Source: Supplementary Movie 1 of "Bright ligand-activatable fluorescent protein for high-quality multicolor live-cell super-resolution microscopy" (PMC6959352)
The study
The authors test UnaG, a protein that fluoresces green only when it holds the small molecule bilirubin, as a label for single-molecule localization (super-resolution) microscopy in fixed and live mammalian cells.

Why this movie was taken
It is a live-cell test of the label. A live Cos7 cell expresses UnaG-Sec61β, which marks the cytosolic side of the endoplasmic reticulum (ER) membrane. The medium contains an oxygen scavenger and 300 nM added bilirubin; excitation is at 488 nm. There is one greyscale panel and no comparison treatment. Each frame is not a direct photograph: it is reconstructed from localized single-molecule signals collected over 1 s, so white spots are computed positions of UnaG molecules and black means few or none were localized. Ten frames, 1 s apart, clock printed from 0 to 9 s; playback is 2× real time. Scale bar 2 µm.

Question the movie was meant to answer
What does the labelled ER look like in successive 1-s reconstructions of a live cell, and does its arrangement change, and if so where and how, over this period?

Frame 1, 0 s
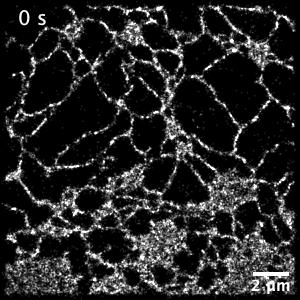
This Cos7 cell's endoplasmic reticulum is one continuous membrane compartment of tubules and flatter sheets. In animal cells generally, reticulon and REEP proteins curve the tubules, atlastins fuse them into junctions, and kinesin, dynein and growing microtubule tips pull new branches, so the network can remodel within seconds. Sec61β, a translocon subunit anchored by its tail, places UnaG on the cytosolic face. UnaG lights up only when holding bilirubin; light oxidizes the bound bilirubin, which leaves, and fresh bilirubin restores the signal (PMC8093618). The test is whether this cycling yields enough localizations each second to follow living membrane.

At 0 s it does: the ER resolves as an extended network. In one region, thin tubules meet mostly at three-way junctions and enclose cytosol-filled polygons; a handful are about 2.5–3.5 µm across, but most are 2 µm or less. Elsewhere, broad, densely labelled patches interrupt the mesh, with tubules running into their edges and small gaps between them. These patches are probably sheets, perhaps nearer the cell centre, but tightly packed tubules could look similar. Smaller patches sit at some junctions. A few tubules seem to end freely, including a spur about 0.4 µm long near the small patch left of the triangular polygon; these could be growing or retracting tips, or just sparse sampling. Beaded tubules likely reflect finite localizations too. One frame cannot show motion.

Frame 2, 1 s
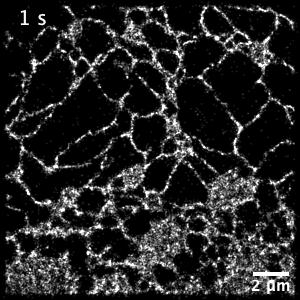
Within one second the ER reshapes locally while its overall framework holds. Most large polygons keep their junctions, their tubules bowing or shifting only slightly, so they probably have stable attachments or balanced tension. The membrane around the dense patches changes more. The rounded cytosolic gap left of the central patch grows from about 1.0 to 1.3 µm². On the patch's other side, tubules now outline small rounded meshes where their paths were less clear before. The small patch left of the triangular polygon is more compact, and a continuous tubule now links it to the junction cluster above. The membrane between patches has also rearranged.

These changes fit membrane flowing between patches and tubules, with branches sliding or fusing, but no fusion is resolved, and sparse sampling could explain some apparent links and breaks, including the gap at the base of the triangular polygon. The short free spur near the small patch recurs in the same place, making it more likely a real stub than a sampling artefact. The large patches persist but stay grainy, so sheets and tight tubule mats remain indistinguishable.

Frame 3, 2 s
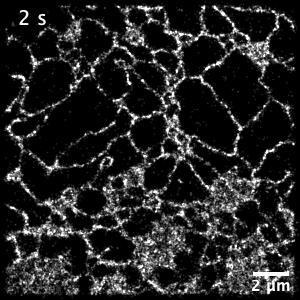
The ER straightens one wall of its upper mesh while the large polygons hold. The tubule forming the top wall of a large polygon in the upper left mesh was bowed upward to a high junction at 0 and 1 s; it now runs nearly straight, about half a micrometre lower. A junction probably slid down to shorten the tubule under membrane tension. The link between the dense central strip and the apex of the large polygon beside it also looks continuous, but it was already faintly traced at 1 s, so better sampling explains it as well as fusion does.

Links may also be lost: the long tubule bordering the largest polygon now ends just short of the junction it reached before. Nearby, a thin side branch shows as a loop about 0.5 µm wide beside its parent tubule, with a faint strand continuing toward the membrane below.

The dense regions keep reshaping. The small meshes beside the central patch have opened or lost their outlines, and the patch's upper edge has receded. These meshes were therefore short-lived, or only partly sampled. The gap left of the patch is about 1.4 µm².

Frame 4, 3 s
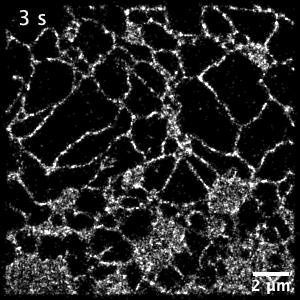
The ER keeps its framework and restores several links that were faint or broken at 2 s. At left, the branch bounding a slender polygon merges clearly with the neighbouring tubule. It was also joined at 1 s and interrupted at 0 and 2 s, so this is probably one existing junction sampled unevenly rather than a new fusion. Near the upper middle, a hooked tubule again reaches the junction below it, as it nearly did at 0 s; growth and fusion are possible, but so is better sampling. The link between the dense strip and the neighbouring large polygon is faint again, and the long tubule thought detached runs faintly toward its junction.

The small loop is less distinct, while the strand beneath it can now be traced to the membrane below, so the branch may be a looped structure on a thin bridge. The large patch beside the triangular polygon looks rounder, and the tubule linking it to the junction cluster is well defined again. Below, short curved tubules replace the previous mesh. The gap left of the central patch has grown to about 1.8 µm² as the wall it shares with the neighbouring polygon shifts away from the patch. Most large polygons still hold.

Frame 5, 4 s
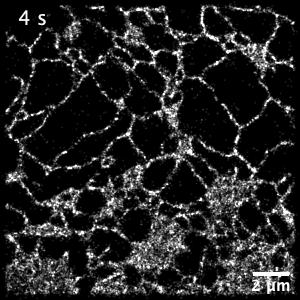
The ER withdraws or loses a free spur and rearranges where dense membrane meets the mesh. The spur near the small patch, about 0.4 µm long and present from 0 to 3 s, is gone, and the bent tubule that carried it now runs straight toward the patch. A short branch probably retracted and let its parent straighten under tension, although its fate was not resolved within the second.

Under the triangular polygon, the hooked tubule gives way to a longer strand with small arches, one enclosing a rounded cytosolic gap. The large right-hand patch keeps its place while its outline loosens. In the dense central strip, a strand bows out beyond the strip's former edge and encloses a clear opening. The gap left of the central patch reaches about 1.9 µm².

The slender polygon's branch is faint near its junction again, so its connection remains a matter of sampling. The long tubule thought detached at 2 s runs clearly to its junction, so that break was brief or undersampled. A small loop is again distinct beside its neighbouring tubule. One wall of a large polygon also shows a break while the polygon keeps its shape, which shows how readily sparse localizations mimic detachment.

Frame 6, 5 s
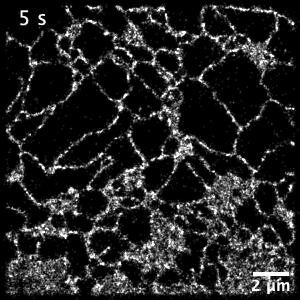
The ER continues to enlarge the rounded gap left of the central patch, now about 2.2 µm², while the polygon on its other side narrows from about 2.1 to 1.5 µm². Their shared wall is moving into that polygon: the tubule slides as a unit, or membrane is redrawn along it, and an unlabelled organelle in the gap could be pushing.

The triangle's left side again runs into a compact node at the neighbouring oval polygon's tapered base, as at 3 s, replacing the separate curved wall of 4 s. Below the triangle, the arches seen at 4 s give way to irregular meshes, so they were short-lived, moved, or were incompletely sampled. The strand bowed out from the dense central strip persists.

The strand below the small loop is now clear and nearly straight, reaching the membrane below; strand and loop together span about 2 µm. The strand was also traceable at 3 s, so it is more likely a persistent thin bridge than a newly extended tip. Beside the junction cluster, the wall of a small polygon, broken into dots at 4 s, is traced again; it was continuous from 0 to 3 s, so this is not a new fusion. The triangle's right side stops short of its apex, a gap too small to call detachment.

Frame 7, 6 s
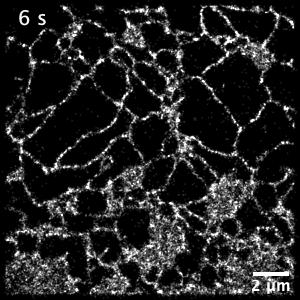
The ER reorganizes beneath the triangular polygon, where the irregular meshes of 5 s give way to two fairly straight tubules that diverge from a junction on its base and run down toward the mesh beside the central patch. Branches may have slid or straightened under tension, or better sampling may have clarified their paths. A rounded cytosolic gap reopens beneath the right-hand patch, about 0.6 µm across, and the patch's lower edge is sharper beside it. The patch's grain changes as it does every second, so its finer texture says little about whether it is a sheet or a tubule mat.

The gap left of the central patch grows further, to about 2.5 µm², and the polygon beside it keeps narrowing.

The node at the oval polygon's tapered base has thinned into small clusters, so any membrane gathering there was brief. The triangle's right side is traced closer to its apex, favouring undersampling over detachment. The strand below the small loop is fainter while the loop is outlined again, consistent with one looped branch sampled unevenly. The small polygon's wall beside the junction cluster remains weakly traced. Most large polygons hold.

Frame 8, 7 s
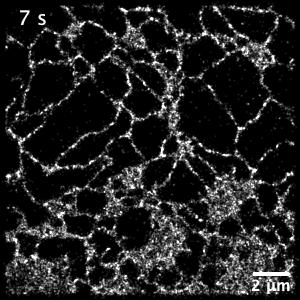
The ER keeps expanding the gap left of the central patch, now nearly 2.9 µm², almost three times its first area, while the adjoining polygon has shrunk to about half its size. The wall between them has moved roughly 0.7 µm since 0 s. This is sustained, directed remodelling, unlike the links that flicker from second to second; the force behind it is unlabelled.

Beneath the triangular polygon, the left of the two straight tubules is fainter but can be traced to the mesh below, while the right is reduced to a short row of localizations, so it is undersampled or withdrawing. The cytosolic gap beneath the right-hand patch widens to about 0.8 µm; the patch itself keeps a similar overall density. The lower end of the triangle's left side now bends toward the small patch, meeting membrane about half a micrometre from its earlier position, which fits a sliding junction.

Beside the junction cluster, the small polygon's wall is again continuous. The strand beneath the small loop is traced down to the lower membrane, with the loop partly outlined at its upper end, so an existing bridge remains the simplest reading. New gaps near a large polygon's apex may be undersampling. Most large polygons hold.

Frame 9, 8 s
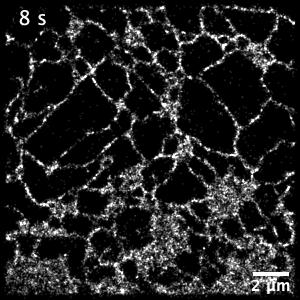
The ER re-forms walls around the triangular polygon. A distinct tubule joins its base to the right-hand patch, and its right side runs into that patch. Beneath, one short curved tubule descends from the base, enclosing a rounded cytosolic gap beside the patch, where a short row of localizations lay at 7 s. A branch probably slid along the patch edge, or an existing one is better sampled. The patch keeps its position and overall density.

To the triangle's other side, the oval polygon has become smaller: its wall with the triangle stays displaced toward the small patch, and membrane signal appears in its lower part. In the dense central strip, membrane thins at the lower end, leaving a narrower neck toward the junction cluster, while the opening beside the bowed strand remains. Membrane may be draining from the neck toward either end. The gap left of the central patch stays near its 7 s size.

The large polygon's upper wall, broken at 7 s, is continuous again, favouring undersampling, though its apex is still faint. The small polygon's wall beside the junction cluster persists. The small loop and its strand are both clear, supporting a looped end on a thin link. Most large polygons hold.

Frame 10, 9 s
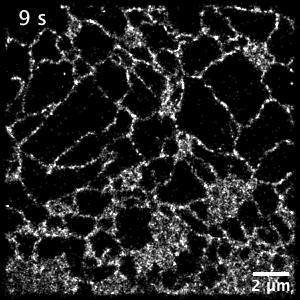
The ER ends with several lasting local changes inside a stable framework. The rounded gap left of the central patch is now about 3.1 µm², three times its first area. In the upper central strip, the slit beside a distinct bowed tubule is sharper; this opening has been present in changing form since 4 s. The strip's lower end is now a thin, interrupted neck above the junction cluster, so membrane has probably moved out of it or been drawn into its ends. Left of the triangular polygon, the small patch looks more compact, and thin arched strands lie beneath it.

Two tubules again descend from the triangle's base, so the single one at 8 s may reflect incomplete sampling. The triangle's left side is broken, and faint membrane lies within the oval polygon beside it; detachment cannot be separated from sparse localization. The small loop is less distinct and its strand is short, while the small polygon's wall beside the junction cluster remains but is fainter.

Over these 9 s, UnaG's total signal falls by about 12%, yet it supplies enough localizations to trace a durable framework. One gap, a few walls and the central strip change progressively; individual fusions and the sheet-or-mat question stay unresolved.

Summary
The ER is a continuous membrane network. In other work, curvature proteins shape its tubules, atlastins fuse them, and motors and microtubule tips pull them. UnaG-Sec61β on its cytosolic face supplied enough localizations to trace it each second from 0 to 9 s, with total signal falling only about 12%; added bilirubin probably helped sustain labelling.

The large polygons kept most of their junctions throughout, which suggests stable anchorage or balanced tension. Lasting changes occurred within this framework. The rounded cytosolic gap left of the central patch grew steadily from about 1.0 to 3.1 µm², while the polygon beside it shrank from about 2.3 µm² to 1 µm² or less as their shared wall moved about 0.7 µm. A bowed wall in the upper left mesh straightened between 1 and 2 s. A free spur present from 0 to 3 s was gone at 4 s, and its parent tubule straightened. The dense central strip gained a bowed strand from 4 s and thinned at its lower end by 8–9 s.

Other connections flickered. The slender polygon's branch at left was joined at 1 and 3 s but faint at 0, 2 and 4 s, and the small polygon's wall beside the junction cluster, present from 0 s, broke at 4 s and returned. A small loop and the strand below it came and went in the same place, probably one looped branch sampled unevenly. Tubules beneath the triangular polygon rearranged repeatedly. The right-hand patch kept a similar density late in the movie.

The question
The movie answers this largely. Each 1-s reconstruction shows a connected ER of tubules, polygons and dense patches. Its arrangement does change, and unevenly: the upper right mesh is almost as similar to itself after 9 s (correlation 0.84) as after 1 s (0.87), whereas the area around the growing gap falls from 0.83 to 0.37 and the mesh below the triangle from 0.74 to 0.35. Independent sampling noise would lower similarity at once but not progressively, so these regions really move. How they move is less certain. Junction sliding, bending and retraction fit, but walls of persistent polygons also break and heal, so single-second breaks and links do not show detachment or fusion. No fixed-cell control is shown, and individual fusions remain unresolved.

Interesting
First, the growing gap began smaller than the neighbour it displaced. In a tension-driven model of the COS7 ER, larger polygons tend to grow and smaller ones shrink (PMC11494354), so tension alone may not explain this; an unlabelled organelle could push, or a motor could pull the wall. I am confident of the enlargement, not of the cause. Two-colour imaging with mitochondria, endosomes or microtubules, with and without nocodazole, would test this.

Second, two short free branches behaved differently. The spur near the small patch disappeared at 4 s and stayed absent, fitting retraction. A stub projecting into the narrowing polygon appears in every frame, weaker at 0 and 8 s; it could be a tethered tip or a stalled, unfused branch. I am fairly confident that both are real. Longer imaging with microtubule and endosome markers, plus atlastin depletion, could distinguish these.

Third, the dense patches stay grainy. In the right-hand patch the grain is nearly as different after 1 s (correlation 0.60) as after 9 s (0.47), as expected if much of it is sampling noise or motion faster than 1 s. The patches could be tubule mats, sheets with dynamic nanoholes, as reported in peripheral ER (PMC6742417), or undersampled flat sheets; I cannot choose. Correlative electron microscopy, reticulon and CLIMP63 co-labelling, and resampling of fixed-cell data to matched localization counts would help.

